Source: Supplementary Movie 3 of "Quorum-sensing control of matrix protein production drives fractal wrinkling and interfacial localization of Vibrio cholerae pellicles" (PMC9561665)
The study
The authors grow pellicles, which are bacterial communities at a fluid interface, between LB culture medium and a mineral oil overlay. They delete or induce genes for matrix proteins and quorum-sensing regulators and test how pellicle shape changes.

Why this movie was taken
It gives a side view of a strain lacking two matrix proteins, RbmC and Bap1 (Rg ΔrbmC Δbap1). Rg is the hyper-matrix-producing rugose parent (vpvC W240R). Culture about 14 mm deep stood in a rectangular-bottomed flask under 2 mL of mineral oil at room temperature. The camera was mounted sideways and focused on a plane at the centre of the flask. There is a single panel and no fluorescent marker is described; this is ordinary photography. The printed clock (hours:minutes) runs from 40:42 h to 103:42 h of growth; 106 frames, so roughly 36 min apart if evenly spaced. Scale bar 10 mm.

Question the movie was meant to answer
Without RbmC and Bap1, how do the shape and position of the pellicle at the liquid interface behave over time, seen from the side?

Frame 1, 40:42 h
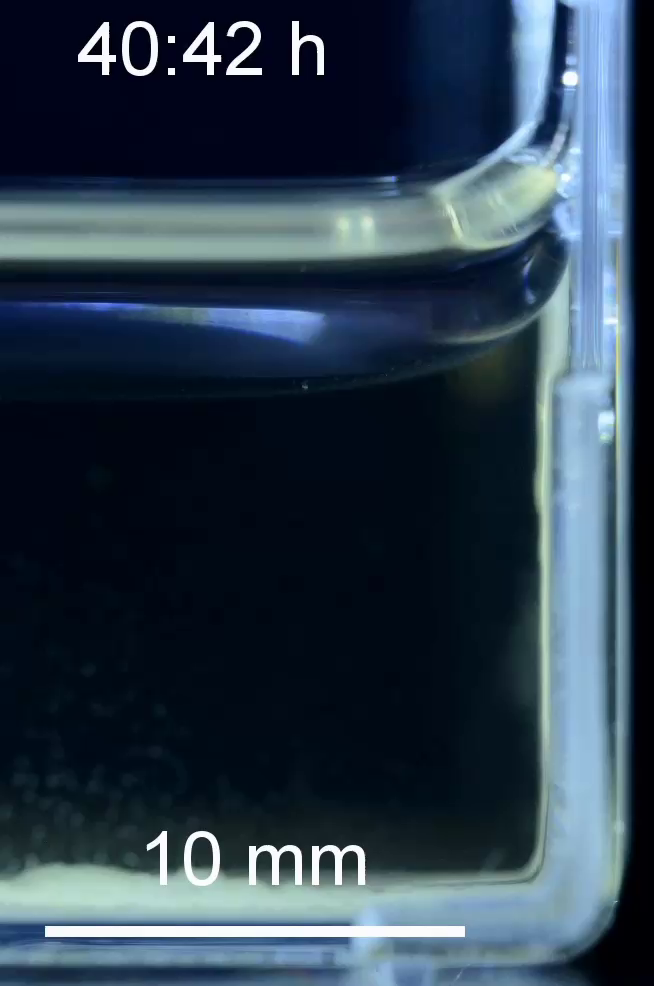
Vibrio cholerae builds a pellicle at the boundary between LB and mineral oil, where cells are held together by a secreted matrix of VPS polysaccharide and proteins. In this rugose parent, vpvC W240R raises cyclic-di-GMP, so the cells overproduce matrix (PMC8157956). From other work, RbmA strengthens cell-to-cell links, while RbmC and Bap1 have partly redundant anchoring roles; a smooth-strain pellicle lacking both still forms, but gentle shaking frees it from glass and it sinks (PMC3161981). Deleting both leaves VPS and RbmA, so the movie probes whether such a community can hold its shape and its place at the interface.

By 40:42 h the population has already divided among several places. The oil lies over the culture as a shallow bowl, its lower boundary climbing toward the side wall. Any pellicle there is a thin, smooth film, marked by a faint rim and a few specks, with no visible wrinkles. Much biomass has gone to the flask floor, where a thick pale layer lies beneath scattered pale clumps, and some material may line the wall. The dark, clear liquid between suggests few dispersed cells and many aggregates. The clumps could be shed from the interface, formed in the bulk or attached to the wall; one frame cannot say which.

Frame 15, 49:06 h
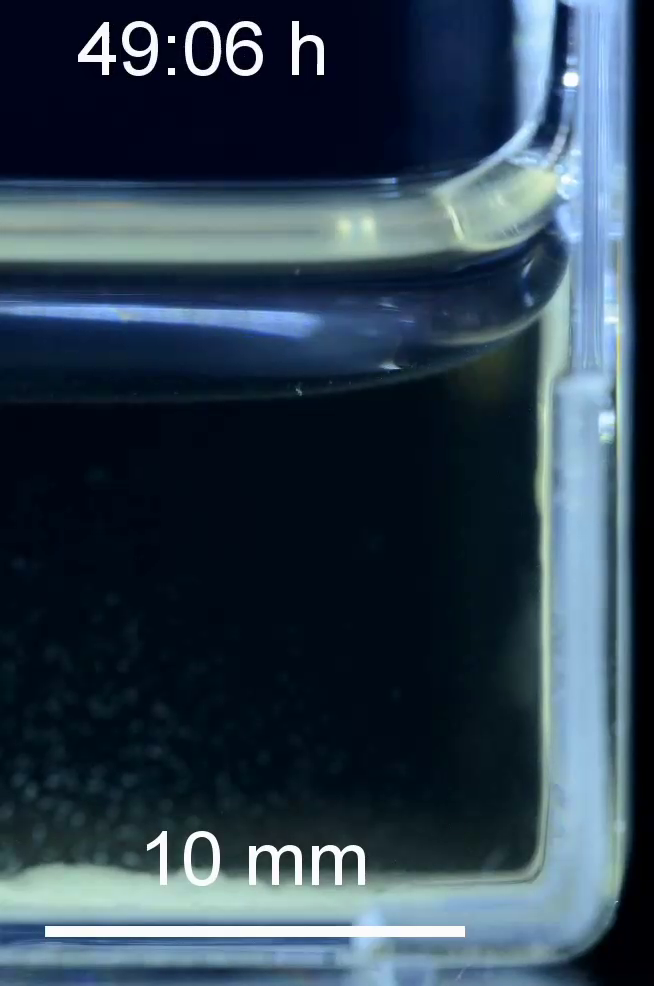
The community keeps growing below the interface while its film at the oil boundary stays smooth and in place. Pale aggregates in the lower liquid become brighter and more numerous over these eight hours, and more show higher up and toward the side wall. They keep the same positions throughout, including isolated ones well above the floor. Free aggregates should sink or move over hours, so these are probably microcolonies attached to the flask's front or back wall, growing in place. If so, losing RbmC and Bap1 does not abolish all attachment in this matrix-rich strain, though the anchoring could be weak.

The film shows no wrinkles, folding or detachment, and the floor layer barely changes. Small bright marks appear on the oil boundary near the wall within a single interval, by 46:42 h. The reflection, the oil and even the air above brighten at the same moment, so a lighting change probably revealed marks that were already there; they are not evidence of new film texture.

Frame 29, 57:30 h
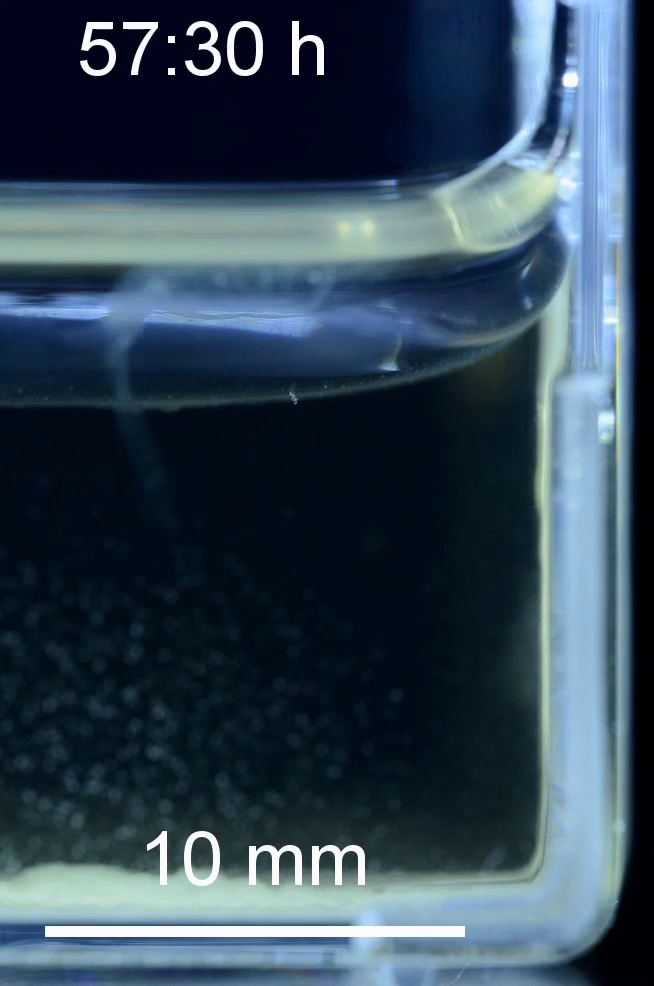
The film begins to lose its smooth shape and its hold on the interface. Where the oil boundary meets the front wall, a faint, lumpy veil of biomass builds slowly from about 54:30 h. Then, between 56:54 and 57:30 h, a strand drops from it, reaching about 6 mm below that edge and 3 mm below the deepest part of the oil. It passes in front of the oil's reflection and is out of focus, so it probably descends through culture near the front wall.

Slow build-up followed by sudden descent suggests that growth adds load until weak adhesion gives way and the heavier biofilm sinks. Without RbmC and Bap1, VPS and RbmA may still hold cells together, which would explain a coherent strand rather than a cloud. Fluid currents could also pull it down.

Meanwhile the interface reflection breaks into wavy lines and its lower rim turns bumpy: the first clear relief, either wrinkling under growth compression or distortion by the pulling strand. Wall microcolonies keep multiplying and brightening.

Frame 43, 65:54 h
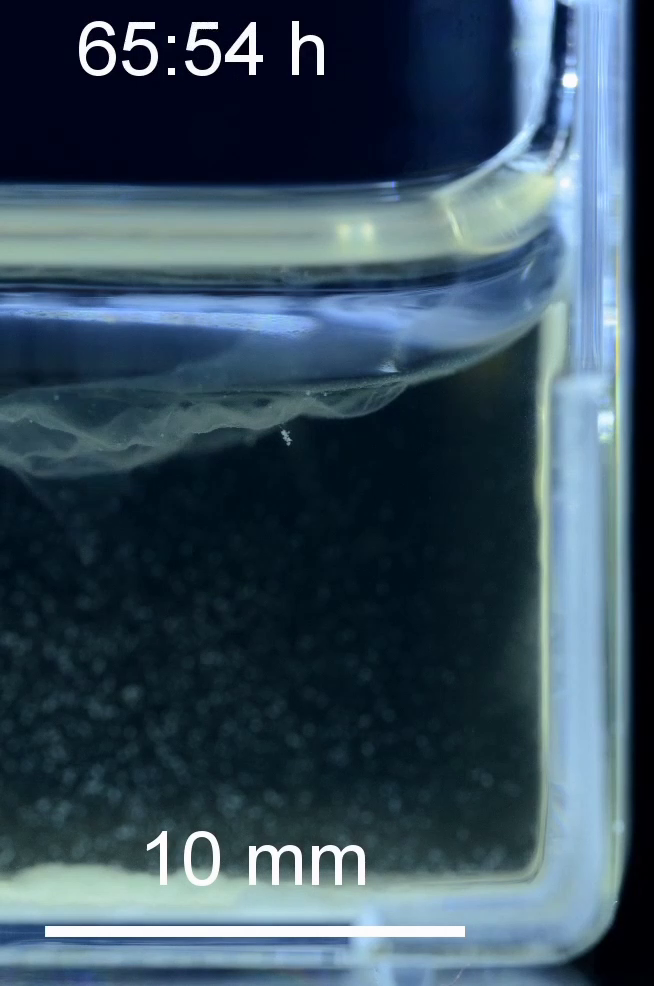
The pellicle is now peeling off the oil as a coherent, folded sheet. The first strand widens until 58:42 h, while the film's rim beneath the oil begins to bulge; at 59:18 h the strand is gone and a small pointed sag hangs at that place. The sag deepens and spreads toward the side wall over the next six hours, becoming a pleated curtain nearly 2 mm deep, while the oil's own boundary stays put. A speck sinks about 1 mm along with the sheet, so the film itself is descending. At 64:42 h a second strand hangs from its lower edge, shortening by 65:54 h.

Growth probably gives the film more area than the interface can hold. Without RbmC and Bap1, adhesion may be too weak to keep the folds against the oil, so they buckle downward, helped by weight, while VPS and RbmA probably keep the sheet intact. The wavy reflection smoothed once the first strand left, so it was probably distortion from that strand; the bumpy rim was the real start of folding. Meanwhile the culture looks hazier, from released cells or a thin coat growing on the walls.

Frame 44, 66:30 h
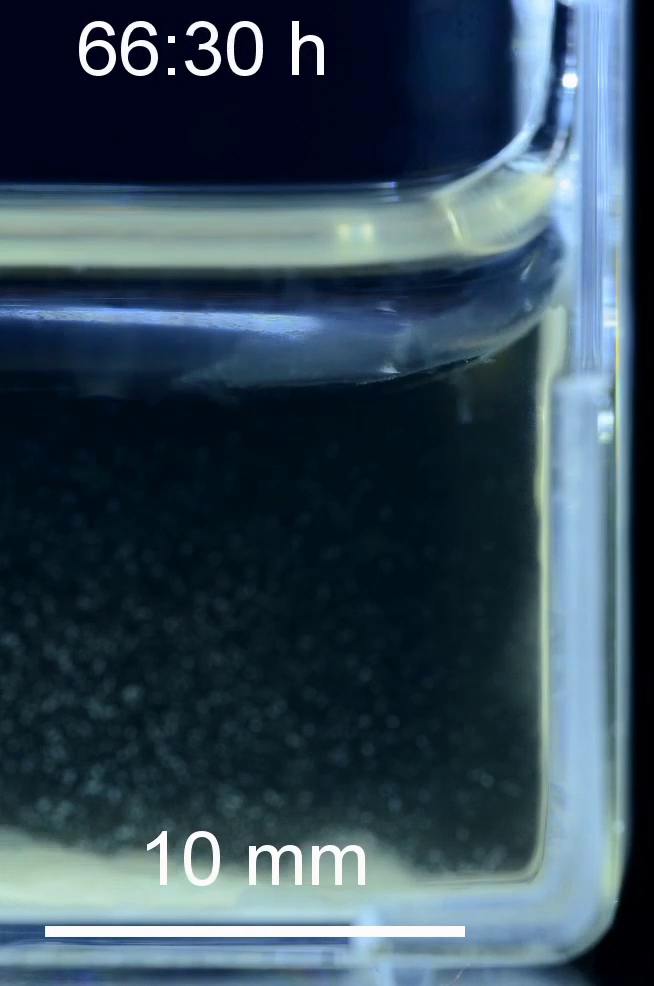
Much of the pellicle has let go of the oil and sunk. Within one 36-minute interval the pleated curtain and its speck vanish, while the floor layer gains a soft mound about 1 mm high beneath where the curtain hung, tapering toward the side wall. The mound is most simply the fallen sheet, though the descent itself falls between frames. Hours of gradual sagging followed by a drop of roughly 9 mm suggest runaway peeling: as contact shrinks, the remaining adhesion bears more weight until it fails.

The film apparently fails at its bond to the oil and perhaps by tearing, since a ragged patch and a thin rim stay near the wall and a short wisp hangs there. The oil boundary survives intact. Wall microcolonies keep their positions, supporting attachment to the flask, so the interface looks like the weaker hold. This fits a role for RbmC and Bap1 in keeping the pellicle there, but without the parent strain for comparison this movie cannot prove it.

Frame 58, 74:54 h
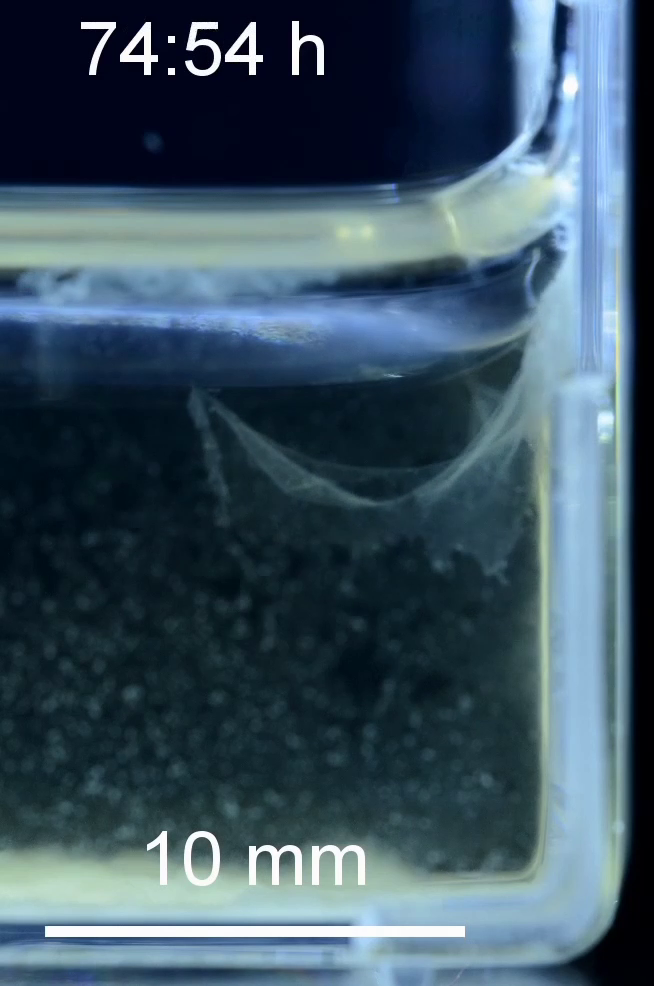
The pellicle material still held at the oil now peels away too, but this time it hangs instead of falling. Ragged strips lengthen first. From 70:42 h the sheet's upper edge separates from the oil; a clear gap is open by 71:54 h, bridged by a few shreds until about 73:42 h. The sheet then sags more slowly, to almost 3 mm by 74:54 h. It stays pinned at the side wall and at one point on the lower rim of the oil, probably a last patch of film bonded there.

The smooth hammock shape suggests weight carried as tension between two anchors. Cells must therefore still cohere strongly, probably through VPS and RbmA, while the bond to the oil fails, reinforcing it as the weaker hold. The torn lower edge shows that cohesion has limits.

Meanwhile, lumpy biomass appears along the oil's front edge by 68:18 h and spreads after 70 h, and the interface reflection turns granular, perhaps a new film forming. The fallen mound flattens, mostly within its first 36 minutes. By 74:18 h two dark holes open in the pale coat of microcolonies on the wall, beneath the hanging sheet. The coat therefore has begun to detach as well, and the darkness of the holes suggests that much of the growing haze is this coat rather than released cells.

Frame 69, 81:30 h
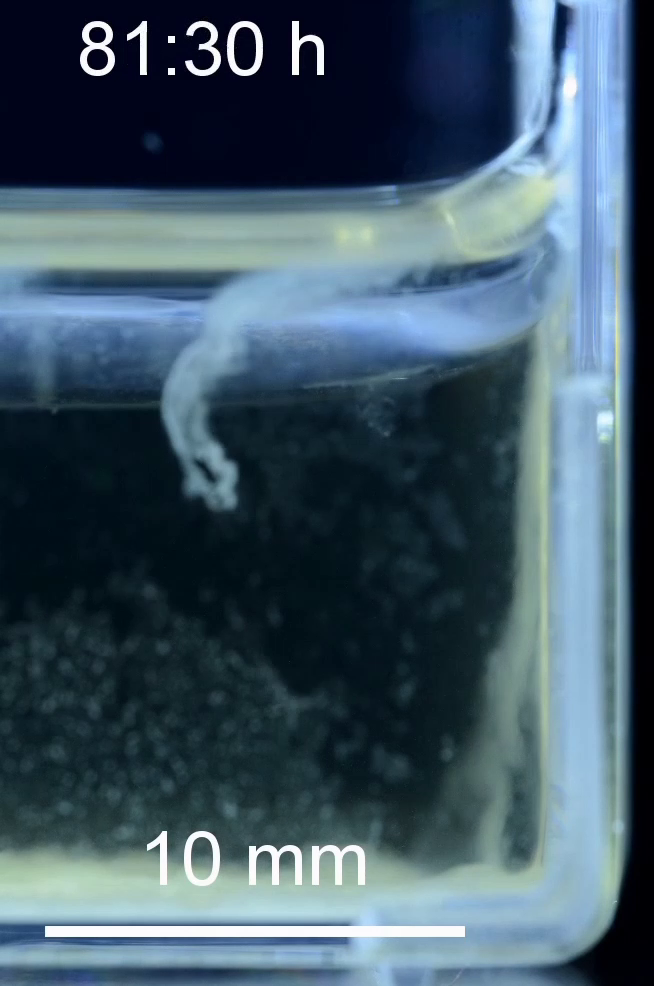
The coat of microcolonies strips from the wall, the hanging sheet fails, and a third mass of biofilm begins peeling. The two holes in the coat merge by 76:06 h and reach the floor by 76:42 h, while the hammock creeps down less than half a millimetre. Wall biofilm is thus lost before the sheet tears, so the falling sheet did not start it; weak attachment of a connected layer is the simpler reading.

By 77:18 h the sheet has torn into taut strips and a thick cord runs from the side wall to the floor, probably containing rolled-up coat. By 77:54 h the anchor beneath the oil has let go, leaving biofilm draped down the side wall. Slow creep followed by rapid tearing suggests load passing to fewer matrix connections until they break. By 79:06 h much of the upper wall is bare, with a ragged edge around the remaining microcolonies; the collapse may have dragged off some of this later loss.

Meanwhile, the lumpy veil at the oil's front edge thickens, then peels from its free end toward the side wall, curling into a folded rope about 5 mm long by 81:30 h. A small new tuft also hangs from the oil by 79:42 h. Detachment therefore recurs while cohesion persists, probably through VPS and RbmA.

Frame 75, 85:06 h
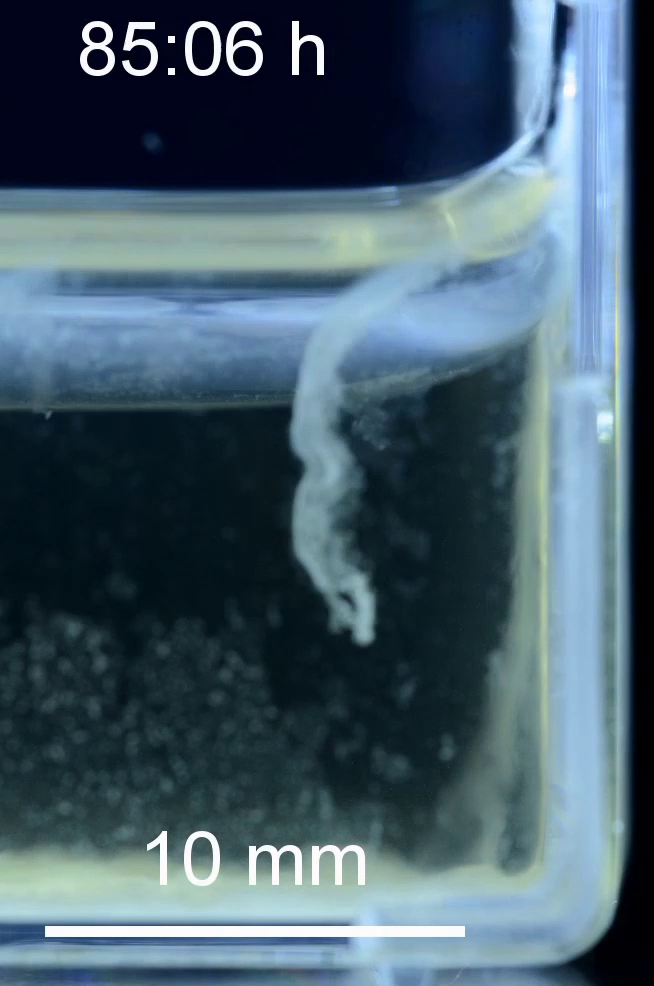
The loosened biofilm keeps peeling from the front edge of the oil boundary toward the side wall, and its free end sinks as an ever-longer rope. The tip drops about 0.3 mm per 36-minute interval until 83:54 h, then faster, by about 1.5 mm in the last interval alone, for a total near 3 mm. The rope grows longer mainly by recruiting newly peeled film: the distance from its kink to its tip and the looped end change little as both descend. Matrix cohesion, probably through VPS and RbmA, therefore transmits the rope's weight to the peel front, and each newly freed stretch adds load, which could explain the acceleration. A patch of weaker adhesion could also explain it.

The small tuft beneath the oil and the sheet draped on the wall barely move, so this is local peeling rather than general collapse. Some sparse clumps on the upper wall fade or disappear, extending the earlier loss, while a pale veil strengthens along the boundary farther from the side wall, perhaps new or displaced film.

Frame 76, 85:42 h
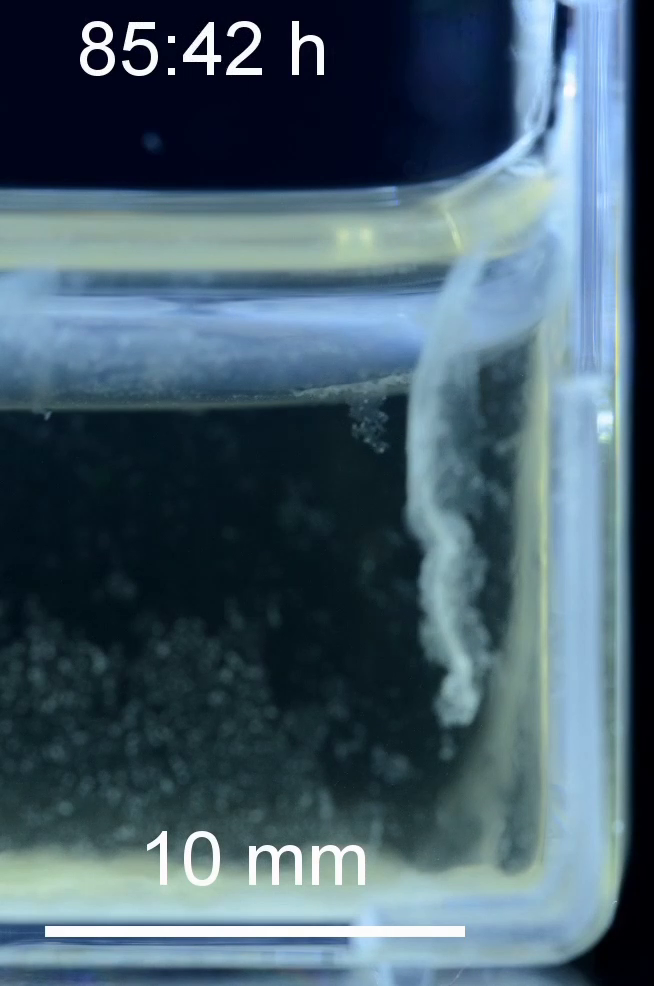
The peeling biofilm is still accelerating, and its peel front has now almost reached the side wall. In 36 minutes the rope's tip sinks about 2 mm, against 1.5 mm in the previous interval, and the whole rope swings 2 to 3 mm toward the wall as its attachment retreats. It now hangs nearly vertically, as expected if weight pulls it straight below the remaining anchor. The kinked lower section keeps roughly its length while the smooth part above it lengthens, which supports growth of the rope by recruiting newly freed film rather than by stretching. The end loop has closed into a compact knot, but the rope has not broken, so cohesion, probably through VPS and RbmA, still exceeds adhesion.

In the same interval many of the blurred clumps that still lay over the upper wall disappear, and the tuft beneath the oil becomes crisp without shifting. A thin coat on the front wall was therefore veiling it, and the moving rope probably carried that coat away; the ragged veil with pale clumps now trailing from the rope's wall-facing side fits this. Some film persists at the oil boundary. The draped sheet and lower microcolonies barely change.

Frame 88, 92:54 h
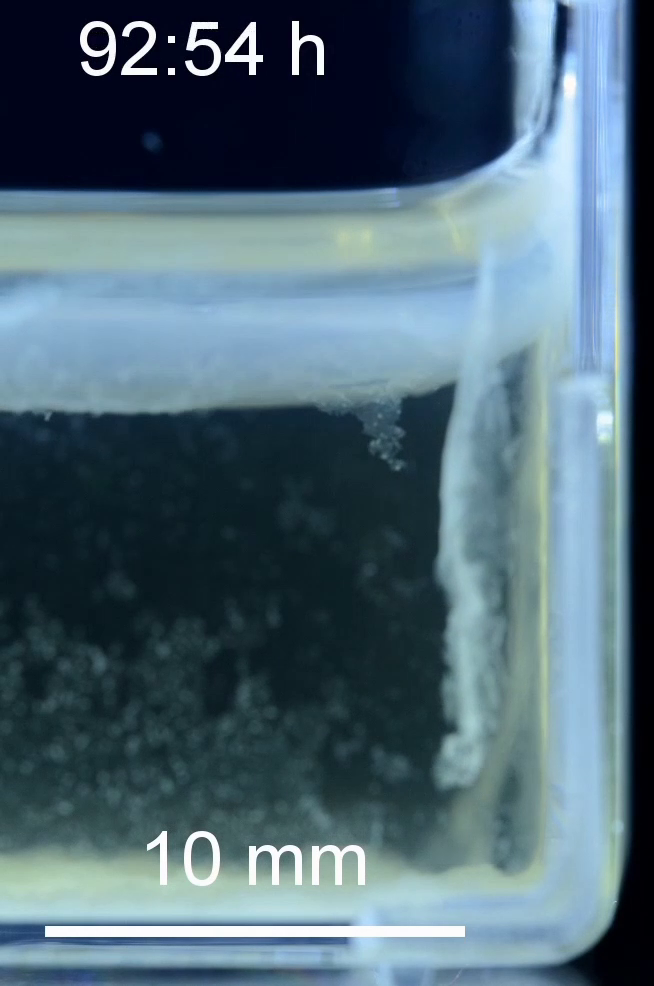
The peeling stalls close to the side wall, and the rope becomes a slowly creeping, hanging biofilm. Its tip sinks only about 1.5 mm in these seven hours, against 2 mm in the 36 minutes before, so the runaway acceleration did not continue. The attachment retreats by little more than 0.5 mm, so adhesion there apparently still carries the load, perhaps helped by thicker or older biofilm at the wall. The kink descends less than the tip, about 1.1 mm, so folds in the lower section are probably straightening or the matrix is stretching; recruitment of new film no longer explains all the lengthening.

Meanwhile film probably thickens again on the oil boundary. Its reflection brightens by more than a third, mostly before 89:18 h, and its patches even out steadily until the surface is uniformly pale and opaque by 92:54 h, as expected if growing film scatters light. The tuft lengthens by about 0.4 mm, mostly before 89:18 h, and its base broadens. Losing RbmC and Bap1 therefore probably does not prevent film formation but weakens its retention. A small gap also opens among the lower wall microcolonies, suggesting further local loss.

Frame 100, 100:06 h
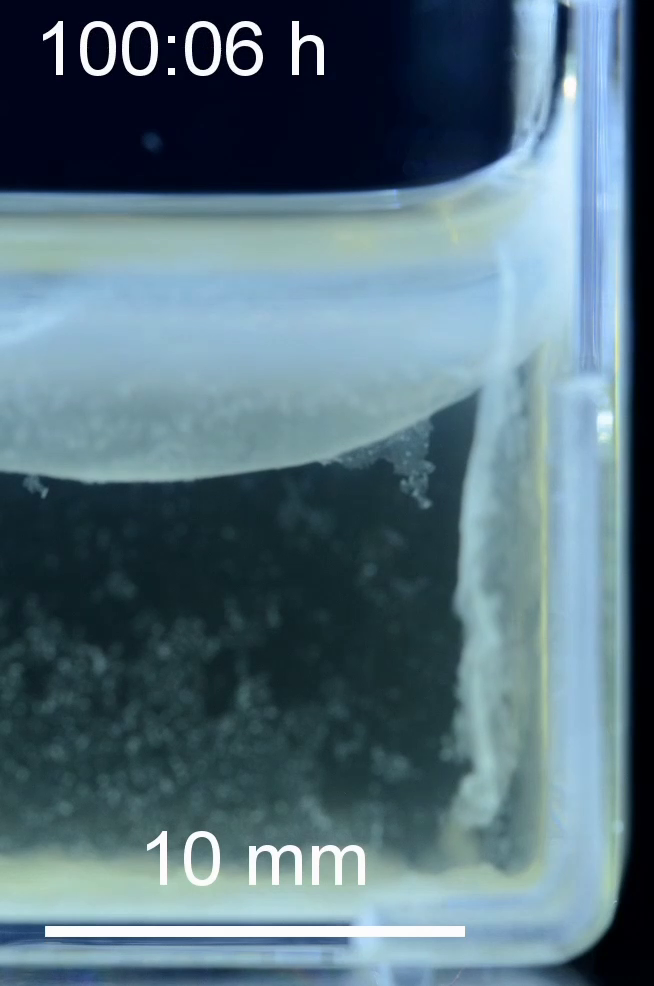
The film-covered surface beneath the oil now bulges downward into the culture, most likely another pellicle sagging off the interface. The bulge starts at one place, between the two tufts, by 93:30 h and spreads along the whole rim by 94:06 h, when the deepest part has dropped about 0.7 mm. It then progressively slows, for a total near 1.7 mm. This local start followed by spreading resembles peeling from a weak patch, with film tension increasingly balancing the load.

No gap shows above the film, but the film is now opaque and would hide one. The oil's front edge and its upper surface stay put. Because liquid volumes are conserved, a true bowing of the oil would have to lift culture elsewhere, and none rises in view. Sagging of the film with culture behind it is therefore at least as likely as bowing of film and oil together, though redistribution outside the view cannot be excluded.

The larger tuft lags, then sinks and shifts toward the side wall mainly after 96:30 h, while its base opens into a thin veil. It is probably carried and sheared by the moving film, rather than simply lengthening by growth.

The rope tip creeps down about 0.9 mm and its attachment retreats slightly, so wall adhesion still resists complete peeling. Wall microcolonies hold position, arguing against a general disturbance.

